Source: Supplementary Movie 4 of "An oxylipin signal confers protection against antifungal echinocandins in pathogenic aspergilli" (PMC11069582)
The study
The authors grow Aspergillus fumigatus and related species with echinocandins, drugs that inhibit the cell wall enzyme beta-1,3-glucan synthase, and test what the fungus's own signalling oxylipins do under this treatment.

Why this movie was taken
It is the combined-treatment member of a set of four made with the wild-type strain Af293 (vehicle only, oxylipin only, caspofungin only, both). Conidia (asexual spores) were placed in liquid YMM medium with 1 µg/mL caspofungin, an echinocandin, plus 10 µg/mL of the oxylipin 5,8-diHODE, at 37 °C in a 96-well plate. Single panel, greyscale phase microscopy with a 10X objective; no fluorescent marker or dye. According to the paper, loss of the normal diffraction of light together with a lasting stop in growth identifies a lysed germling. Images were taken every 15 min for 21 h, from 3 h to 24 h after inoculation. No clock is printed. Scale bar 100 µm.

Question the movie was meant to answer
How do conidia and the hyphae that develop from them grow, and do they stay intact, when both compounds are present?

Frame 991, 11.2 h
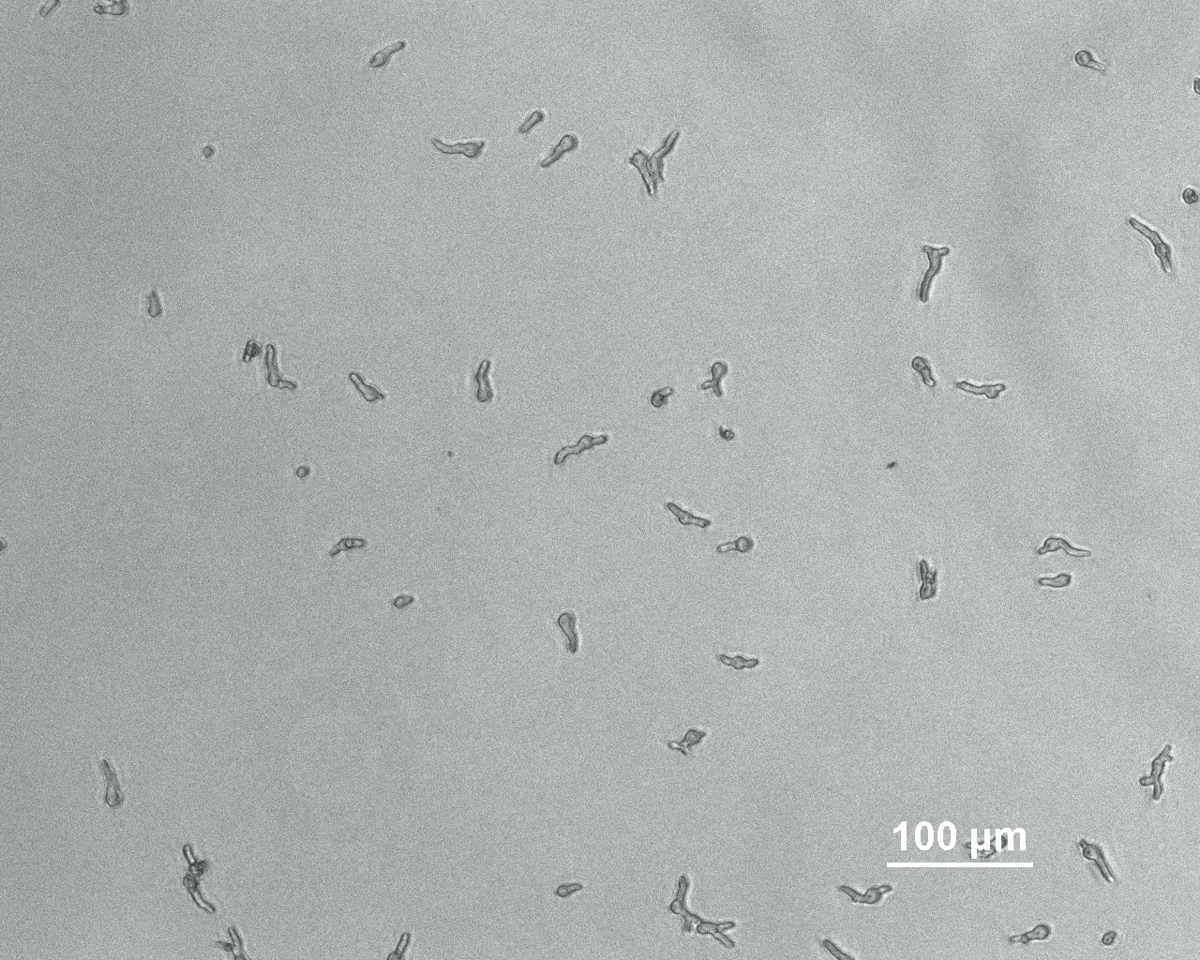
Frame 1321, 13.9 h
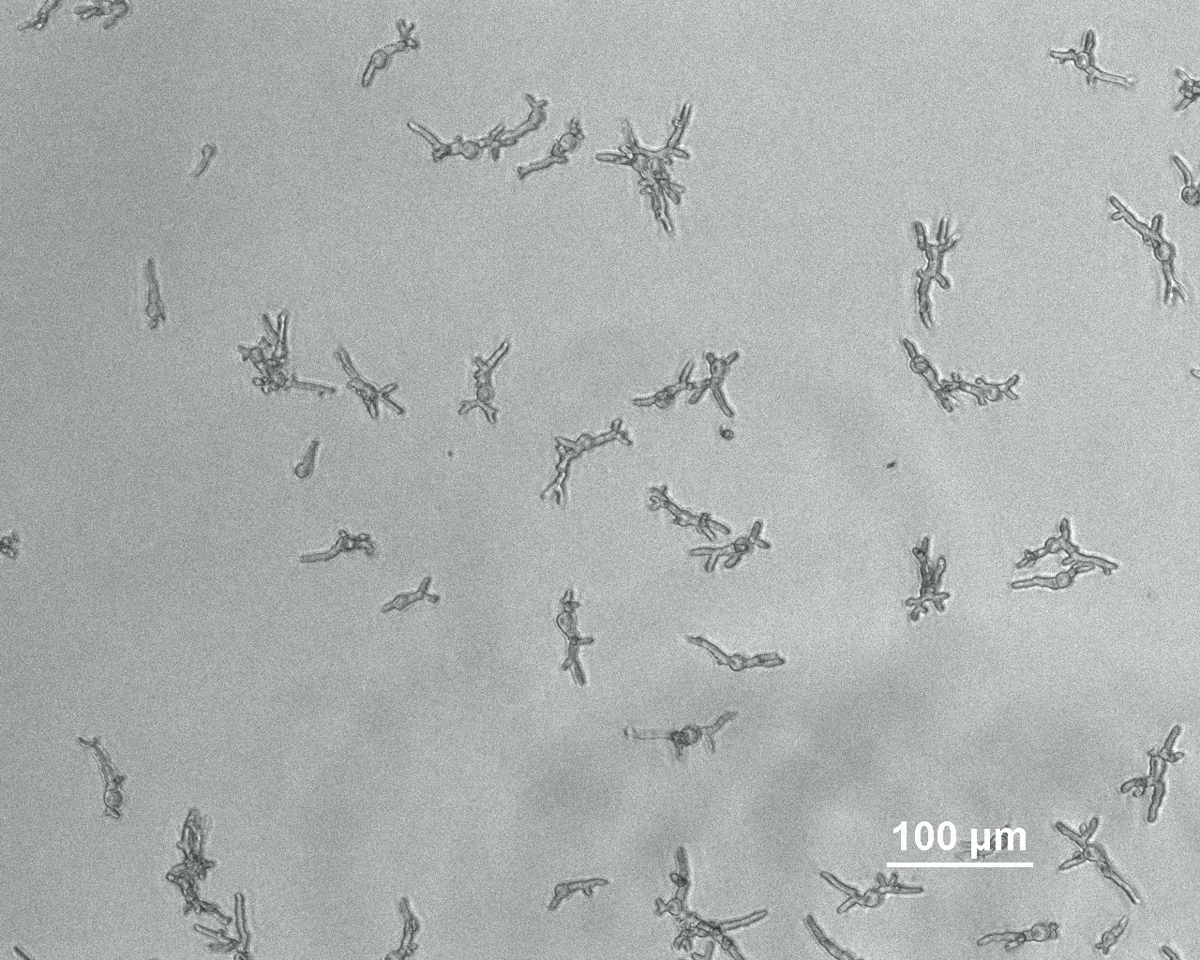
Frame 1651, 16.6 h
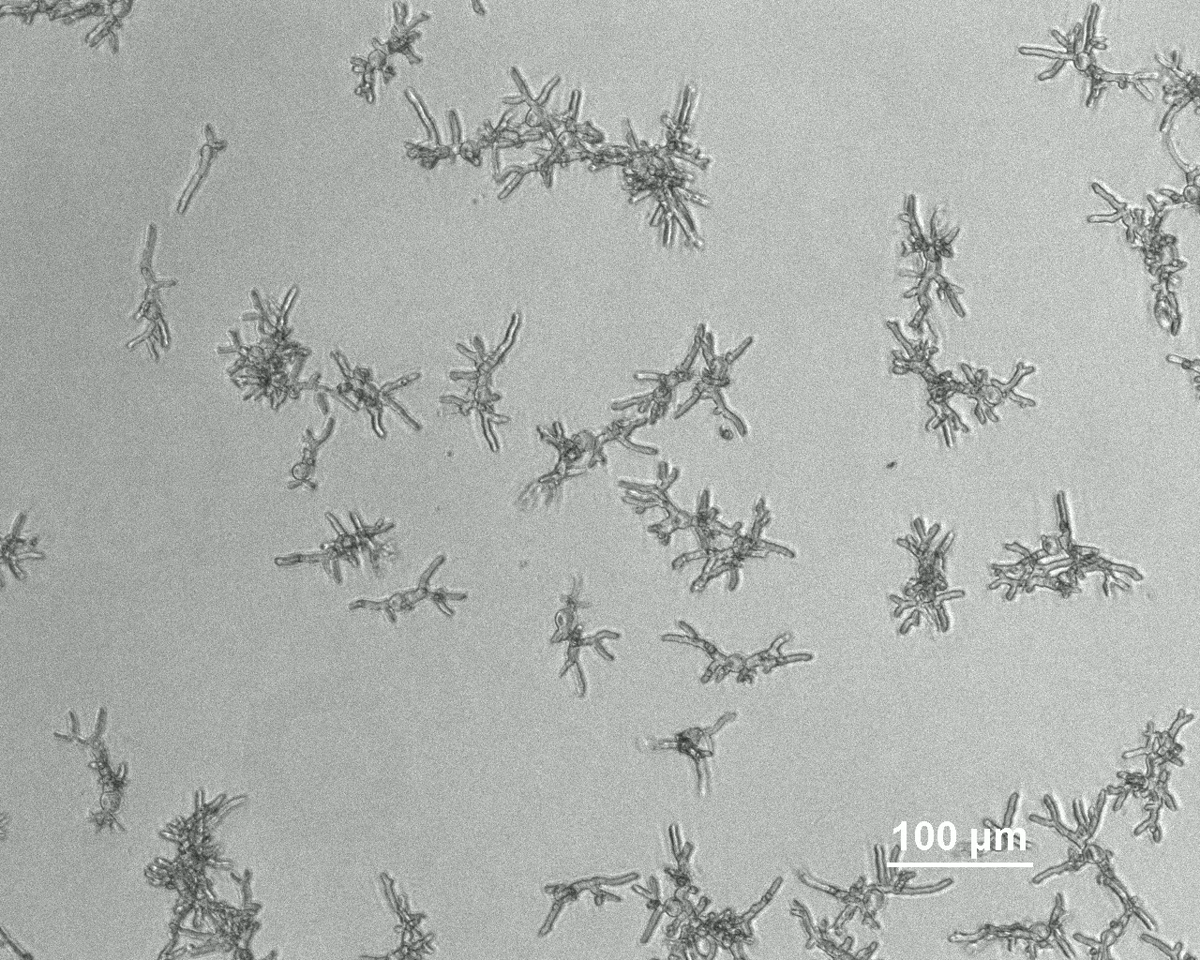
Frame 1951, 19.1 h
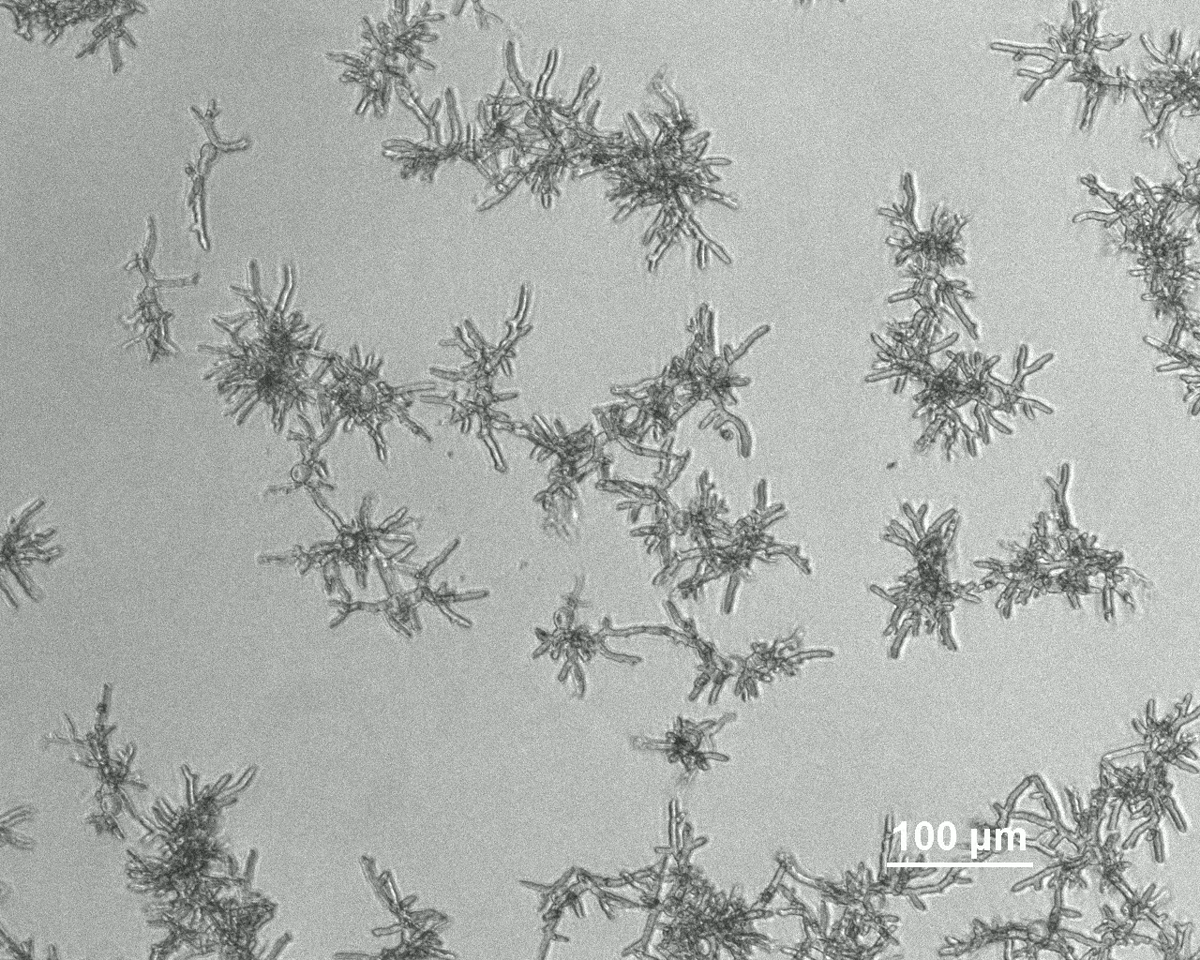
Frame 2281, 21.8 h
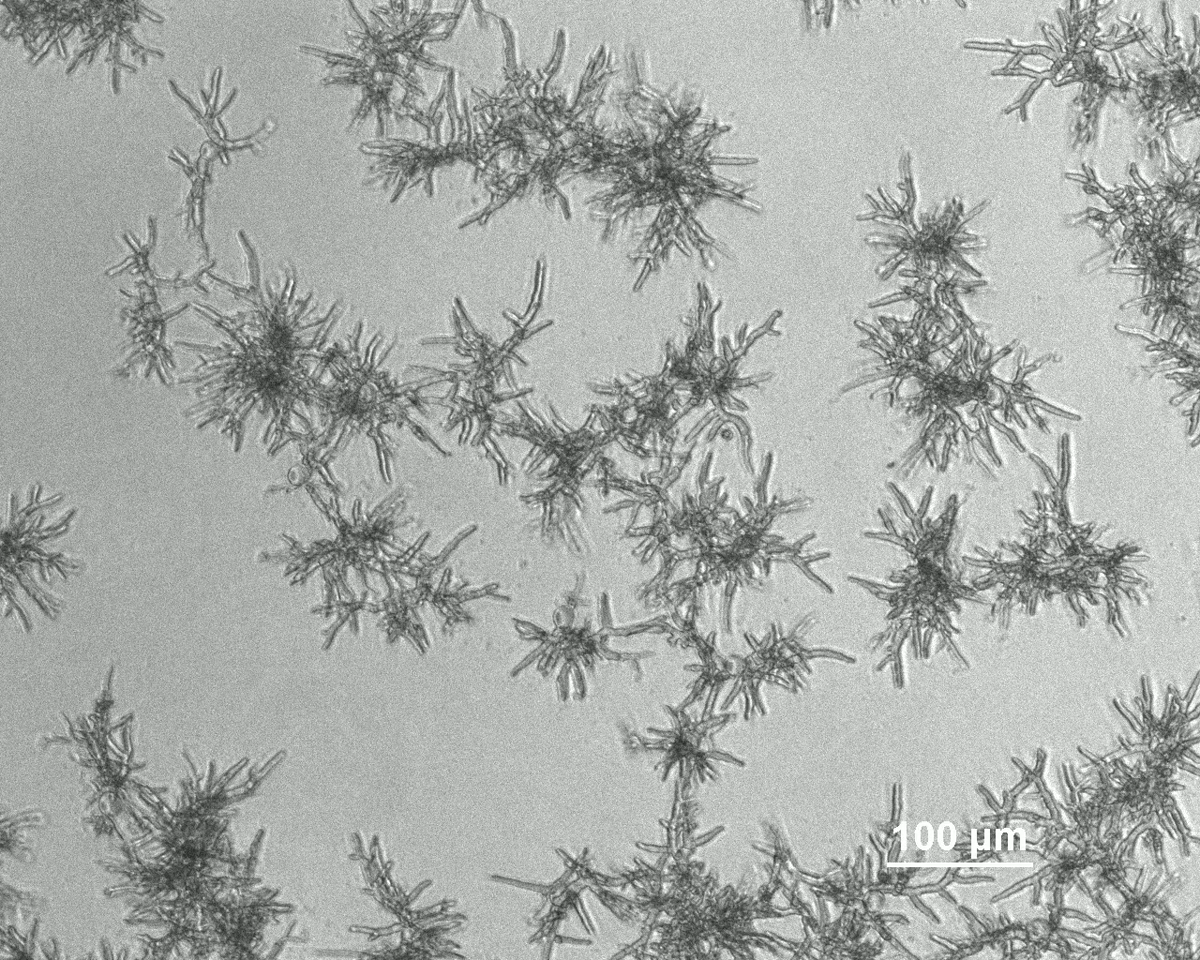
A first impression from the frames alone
Lysis kills branches rather than whole germlings: the failure unit changes from cell to compartment. Seen: apart from one conidium that collapses as it first polarises near 10.3 h, losses take single arms within one 15 min step while branches on the same germling stay contrasty and lengthen. The earlier comparison noted that with caspofungin alone at least a dozen of some sixty germlings emptied completely between about 10 and 14 h. Here whole-cell loss is nearly absent in that window and the first arm losses come only at about 13.6-13.9 h. Inference: 5,8-diHODE may not stop tips bursting but may confine each burst, for example through earlier or denser septation, faster pore plugging or a thicker lateral wall. This is distinct from simply fewer bursts. Limits: one field per treatment, different density and focus, no viability dye.

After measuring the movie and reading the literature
Fungal branches burst singly with or without oxylipin
With drug plus oxylipin about 7 of 46 young fungi lost a single branch and only one died outright, but with the drug alone about 27 of 68 also lost branches and lived, so surviving a burst branch is not something the oxylipin creates.

What could not be tested. The claim needs replicate fields, a stage-matched comparison with many bursts, and a view of septa or viability. These movies give one field per treatment, eight germlings with losses under cotreatment, and no dye.

What is there. The description of Movie 4 holds. Of about 46 germlings, one is lost entirely, a conidium that collapses at 10.25 h as it polarises, and about seven lose an arm between about 13.5 and 16.5 h while the rest lives and branches. Traces support two: germling 37's arm falls from 23.0 to 17.7 with no fall in its body, and germling 10's arm from 30.0 to 18.3. A trace on germling 35 did not register the loss seen by eye.

Why the changed failure unit is not supported. Losing an arm and living is common with caspofungin alone. In Movie 3 about 35 of 68 germlings die entirely and about 27 lose an arm and regrow (20 at the most cautious). None of those 27 is in the automatic list of frozen objects. Germlings 59 and 42 lose an arm at 12.0 and 12.5 h beside unchanged bodies. The CEA10 caspofungin-only movie shows it in six germlings. If the oxylipin turned whole-cell failures into arm failures, survivors should show more arm loss. They show less: about 7/45 against 27/33, or 9/45 against 20/33 on a cautious count. Per germling, arm loss is not commoner with the oxylipin; that it is rarer depends on the doubtful cases.

What speaks the other way. Among germlings with any loss, the partial share is higher with the oxylipin: 7/8 against 27/62 (p 0.026), and 0.06 to 0.004 under other counts. Whole losses in Movie 3 mostly hit one- or two-armed germlings before 12.5 h, when Movie 4 has a single burst, and that one was total. Later first bursts split 7:0 against 4:3, too few to decide. A confinement effect added to fewer bursts remains possible.

Repeat. Non-growing CEA10 objects fall from 28/44 to 6/48, a rough measure. Arm loss in Movie 8 was not inspected.

In print. Fig. 2 plots whole-germling survival; the introduction already says echinocandin lysis stops at plugged septa. PMC10964416 shows segment-limited death under an echinocandin alone; PMC10174577 proposes ZfpA-driven septation as protection. I found no whole-versus-arm tally, but several figures were not viewable.

Verdict. Seen: fewer and later bursts, with arm-level losses in both treatments. Inferred: that stage explains the higher partial share. Untested: septa, plugging and cause.

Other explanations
1. Confinement by the oxylipin (earlier/denser septa, faster plugging), as an addition to fewer bursts: for, the higher partial share above and published septation by 5,8-diHODE; against, arm loss does not increase, the sole early burst was total, and the late comparison is not significant. About 20%. As a replacement for fewer bursts ('not fewer but smaller'): contradicted in these fields, under 5%.
2. Delay alone: slower early growth carries germlings past the vulnerable stage. For: median object area at 10 h 456 px vs 653 px in Movie 3 from near-equal starts at 7 h (222 vs 228); focus differs. Overlaps with the best explanation; about 10% as the sole cause.
3. Focus or crowding artefact: cannot make local step losses beside unchanged bodies (37, 59, 42), but can hide late losses in both movies and inflate counts in clusters. Under 5% for the main pattern.
4. Chance in one field: unlikely for whole loss (replicates in Fig. 2b); open for arm loss.

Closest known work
Nearest, opened: PMC10964416 (passages): under micafungin the control strain shows dead hyphal segments 'likely delimited by septa' while the rest stays intact; septation mutants show extensive dead stretches. Same compartment-limited death with an echinocandin alone; no oxylipin.
PMC10174577 (passages): ZfpA overexpression raises septation, and the authors propose this may protect against echinocandins. Same idea as the reader's mechanism; mutants, not oxylipin, and no lysis-unit count in what I read.
PMC3334906 (passages): echinocandins lyse individual tips/cells in microcolonies.
PMC13321839 (passages): same group; 5,8-diHODE/ZfpA reduce complete germling lysis, partly via chitin; no arm count found.
Search results only, not opened: PMC5345055, PMC5745230, PMC12884456.
Left as new: only a count of whole versus arm loss with and without 5,8-diHODE, which here does not establish a change of unit.

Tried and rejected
Step-loss detector as a count: rejected, 190 events in the drug-free control; used only to cross-check Movie 7 germlings already seen, where it missed two that I had scored by eye as arm losses (15, 17). Contrast-drop score: caught only 7 of the Movie 3 whole losses because ghosts keep outlines. Fixed windows showed no clear loss for Movie 4 germling 35 upper arm and Movie 3 whole loss 57. Movie 8 strips and frames could not be shown. Losses after about 17 h not counted because of overlap. 'Arm loss is rarer per germling' is kept only as 'not commoner', since it fails with the cautious count.

